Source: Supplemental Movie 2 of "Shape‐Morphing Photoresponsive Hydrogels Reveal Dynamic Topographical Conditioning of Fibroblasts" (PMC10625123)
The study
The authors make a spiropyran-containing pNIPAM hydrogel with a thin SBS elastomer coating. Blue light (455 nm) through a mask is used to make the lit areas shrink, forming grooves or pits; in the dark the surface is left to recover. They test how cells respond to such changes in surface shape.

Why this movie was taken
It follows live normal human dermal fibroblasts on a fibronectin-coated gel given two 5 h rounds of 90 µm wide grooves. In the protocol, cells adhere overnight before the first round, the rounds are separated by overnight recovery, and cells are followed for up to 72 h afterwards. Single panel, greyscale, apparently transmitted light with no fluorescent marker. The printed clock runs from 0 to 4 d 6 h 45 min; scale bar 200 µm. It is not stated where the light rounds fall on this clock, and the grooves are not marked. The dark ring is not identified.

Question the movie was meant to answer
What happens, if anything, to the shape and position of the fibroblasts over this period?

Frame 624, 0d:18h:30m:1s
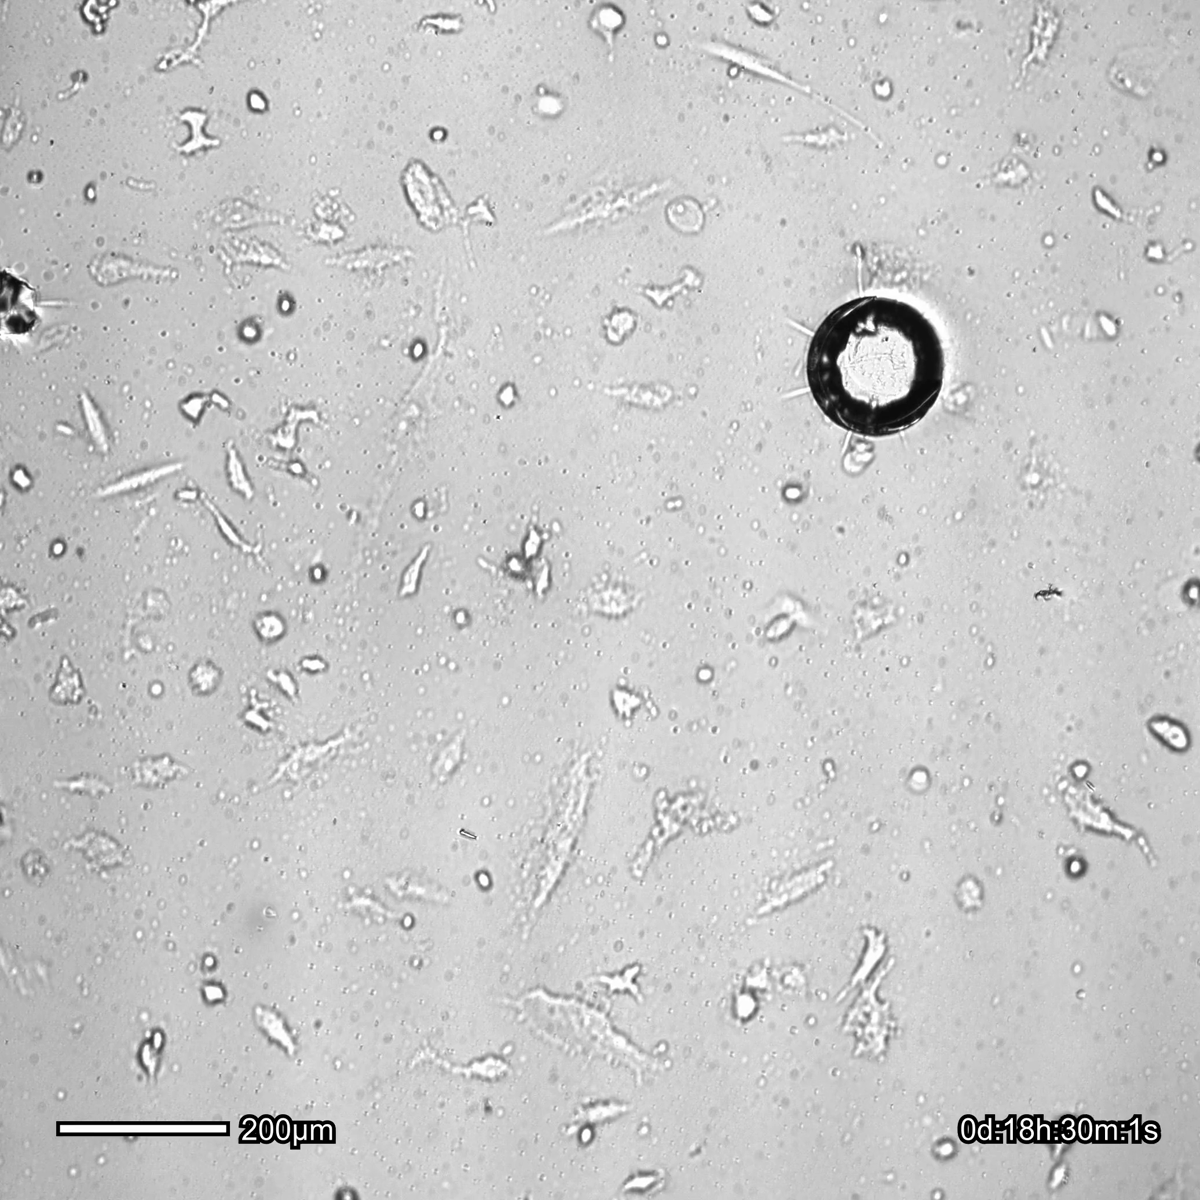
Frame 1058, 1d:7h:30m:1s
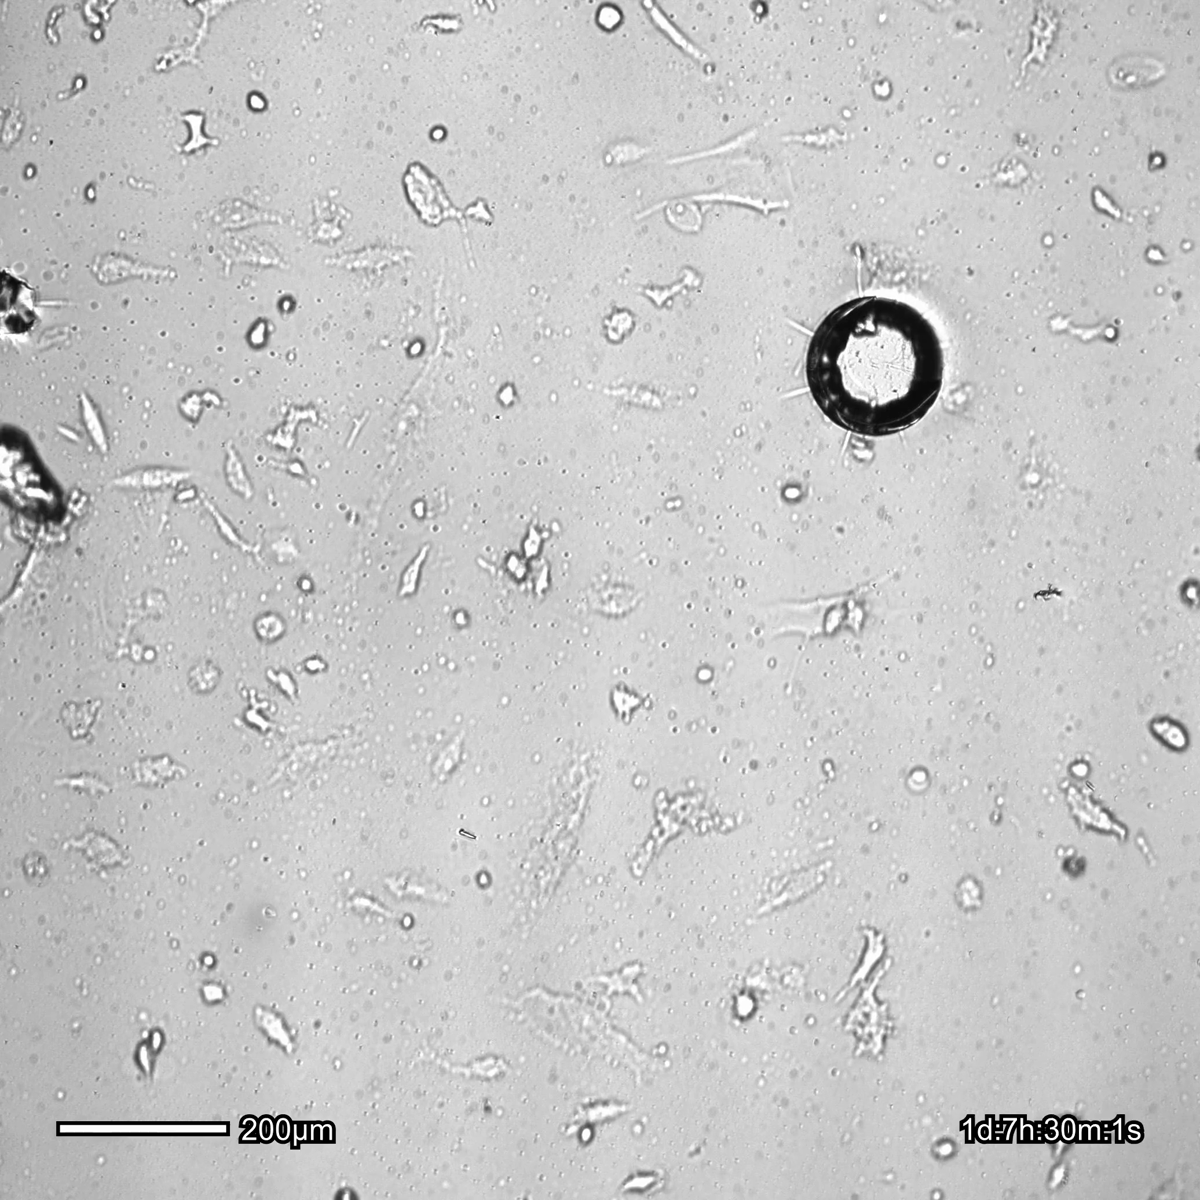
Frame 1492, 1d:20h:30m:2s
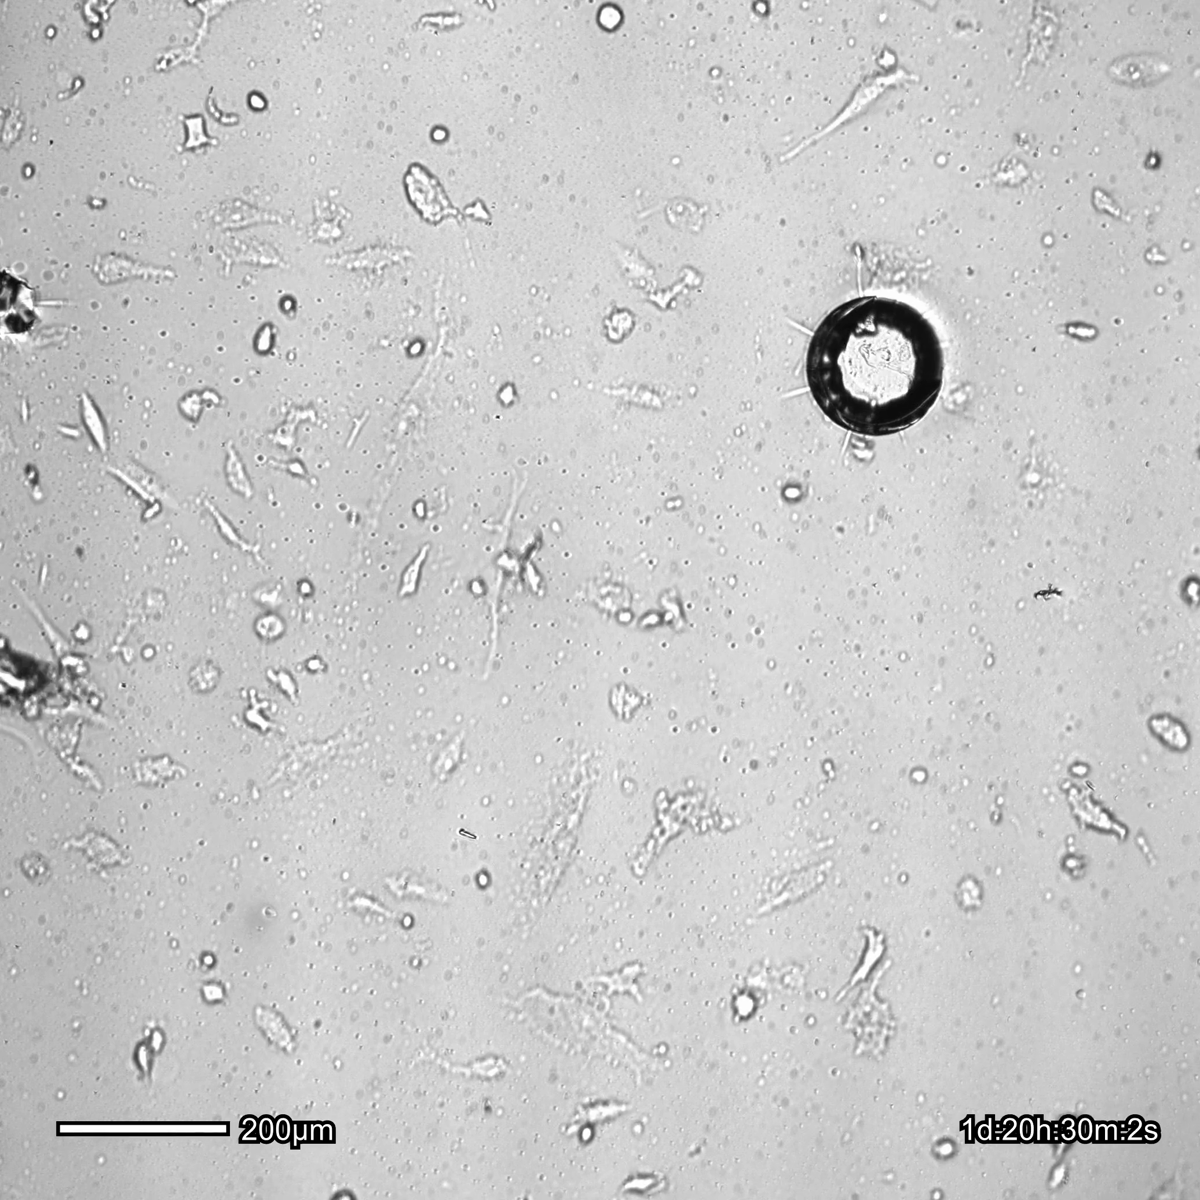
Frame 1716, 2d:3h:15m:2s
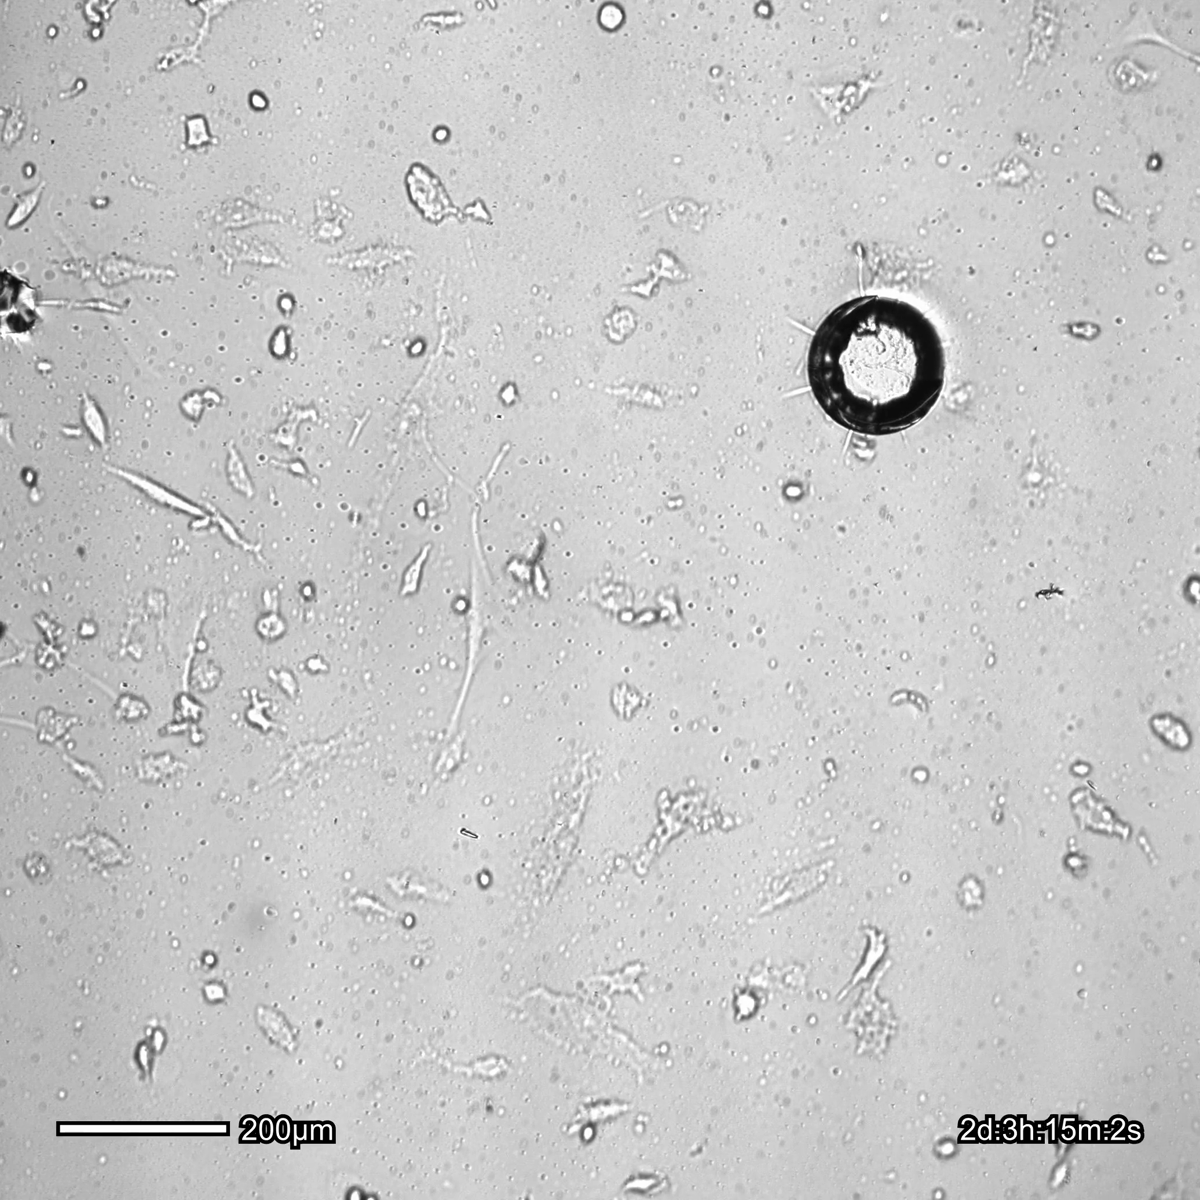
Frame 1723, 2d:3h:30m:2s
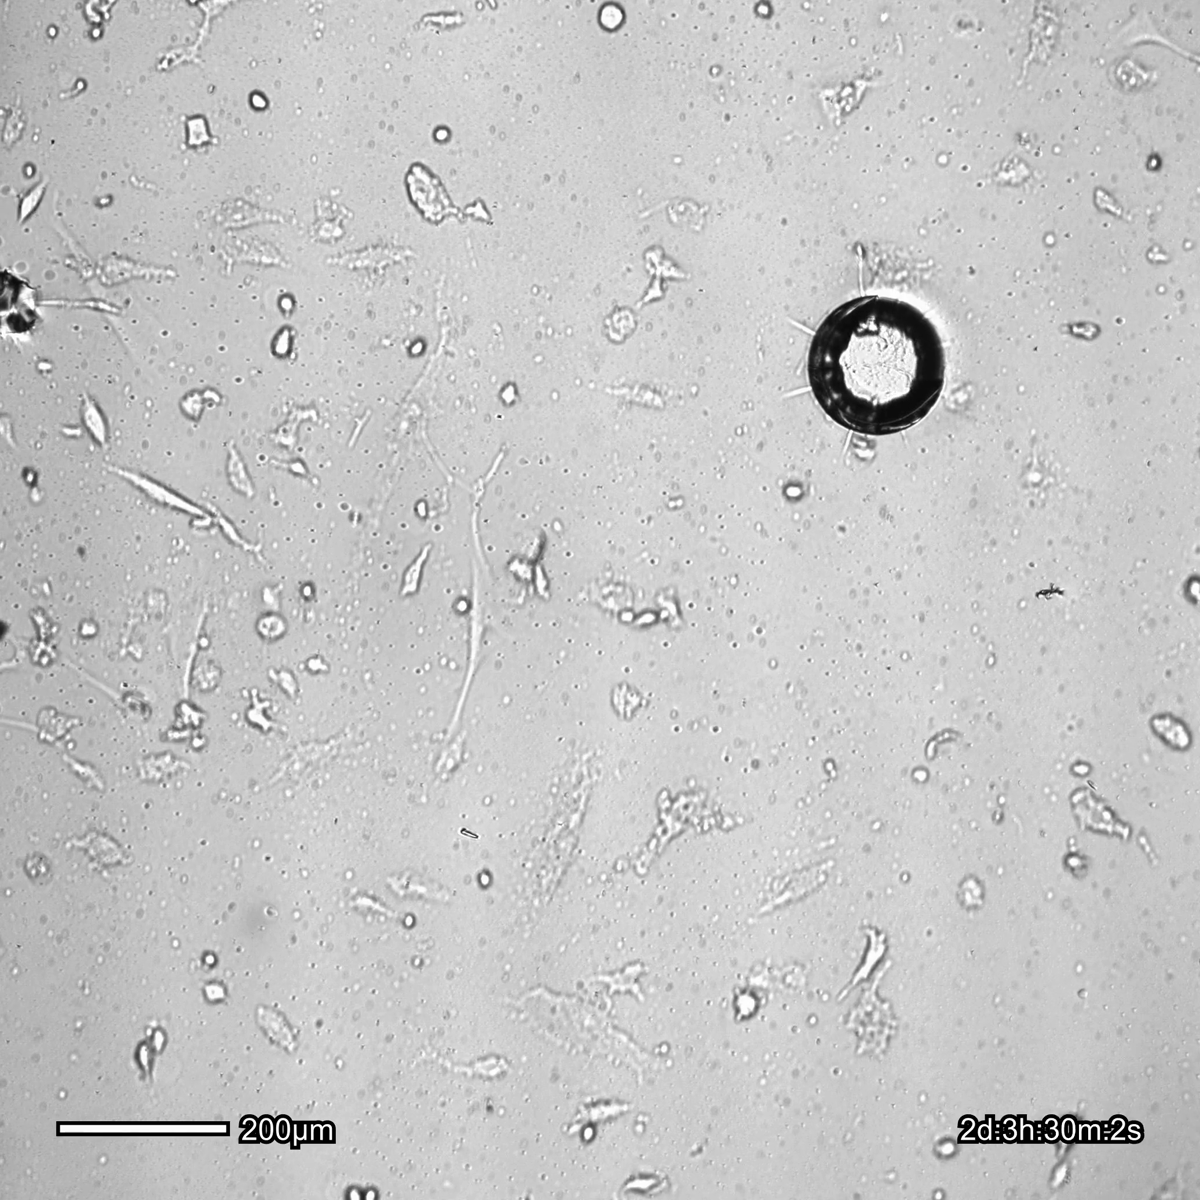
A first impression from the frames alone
Motile fibroblasts uproot still bodies, gather them, tow them and then leave them. The frames show three separate crawlers moving bodies that had kept their sites for about 18 h to over three days. The right-of-centre cell turns an oval neighbour, gathers a granular body and small round bodies, stretches to roughly 285 µm with them at its middle, contracts to a heap, and by frame 1375 has left. The deposit stays beside the central cluster to the end. The lower-right cell takes the sphere and a granular cell about 250 µm. From general knowledge, fibroblasts exert strong traction and can take up dead cells. I infer that this is either clearance-like behaviour or passive entanglement with weakly attached remains. The repeated gather, tow and drop sequence is not explained by the background.

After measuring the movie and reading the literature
Few crawling fibroblasts drag their still neighbours around
In one four-day movie where most skin cells sit almost unchanged, a few crawling cells pull cell-sized bodies off their sites, carry them up to about a quarter of a millimetre, and in at least two of five cases leave them behind.

Two things cannot be tested here: whether the carried bodies are dead, and whether they are inside or on their carriers. There is no dye and no flat-gel movie.

Most bodies on this gel hardly change. Over three hours the median body in Movie 2 correlates with itself at 0.96-0.99; in Movie 1, after one round of light, the figure is 0.54. Movie 1 shows that the measure sees living motion, but it is crowded and lasts only 9 h. Among the still bodies of Movie 2 at least four fibroblasts crawl for many hours, and I watched five episodes in which they carry others.

The clearest is right of centre. An oval and a granular body keep their sites within about 4 px for 18 h. A strap-like cell touches the oval, which turns; the cell bridges to the granular body and all become one clump. The clump moves about 150 µm and back. A round body still for about 38 h is added, and the cell crawls off to the central cluster, leaving a heap. At lower right a cell moves a sphere about 250 µm and a granular body about 90 µm, and still has them at the end. Others carry bodies in the upper field, and one body is pulled off, swung about the cell and left. Release is clear in two of five episodes.

Drift does not explain it: five untouched bodies stay within about 4 px. Across the field, 20 of 28 bodies with strong activity at their edge lost their original image, against 3 of 28 without. That is association. The stricter test of order is weaker: nearby motion is raised before 15 abrupt changes (AUC 0.89), but only 7 pass the baseline 95th percentile. Four touched bodies stayed put. Contact before displacement is therefore seen in the close-up cases and only a tendency overall.

Sticking plus traction is the simplest reading, since outlines are kept and some bodies are left recognisable. Attempted clearance, or quiet living cells being pulled, remain possible.

The paper cites this movie for shape recovery and 'little migration'. Figures 2-6, S11 and S17 show no carried bodies. S17 shows spread cells with actin and vinculin at 24 and 72 h, so not all cells there need be dead; viability was measured 1 h after light. A late viability stain would settle what the still majority is.

Carriage by crawling amoebae is known, as is uptake of dead cells by fibroblasts. What is left as new is modest: human fibroblasts moving whole, long-attached neighbours, in one movie.

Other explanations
Clearance-like uptake (efferocytosis), about 17%. For: fibroblasts are known non-professional phagocytes; bodies from separate sites are gathered. Against: cargo is near carrier-sized, keeps its outline and is left in 2 of 5 episodes. Three episodes without clear release do not speak against it.
Living, quiet, weakly attached cells pulled or crawling with the carrier, about 15%. For: reported viability about 85-90% 1 h after light; fixed cells at 24-72 h are shown with actin and vinculin (Figure S17); the lower-right sphere was reshaping in its first hours; 20/76 bodies were not frozen at the start; 8/15 onsets lacked clearly raised nearby motion. Against: the watched cargo was still for tens of hours before contact.
Drift, stage step, focus or splicing, about 1%: neighbours and dots stay fixed.
Gel recovery alone, about 2%: displacement goes with contact, but light times on this clock are unknown.

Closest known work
PMC6364505 (opened by passages), nearest: Dictyostelium 'trucks' pick up and move microparticles by unspecific adhesion, up to five times their size. Same: contact, pick-up, carriage, clustering. What is left as new: human fibroblasts, and whole neighbouring cell bodies that had been attached for many hours.
PMC5712531 (opened by passages): review stating fibroblasts can engulf apoptotic cells. Differs: engulfment, not carrying and leaving.
PMC12615048, PMC10349065 (abstracts only): efferocytosis by fibroblasts or stromal cells.
From memory, untested: phagokinetic tracks of 3T3 cells clearing gold particles.

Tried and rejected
Template tracking through heaps failed after contact (match <0.5), so distances come from gridded registered crops, and identities in the central heap after frame 1237 are uncertain. The first contact test let the body's own motion in and was tightened in a check, which weakened it to 7/15. Checks gave no output. Rejected: drift and film motion; 250 µm for the granular body; 'leave them' as a rule (2 of 5); 'cargo is dead' as a finding (no dye); 'always uprooted' (4/28 touched bodies stayed).

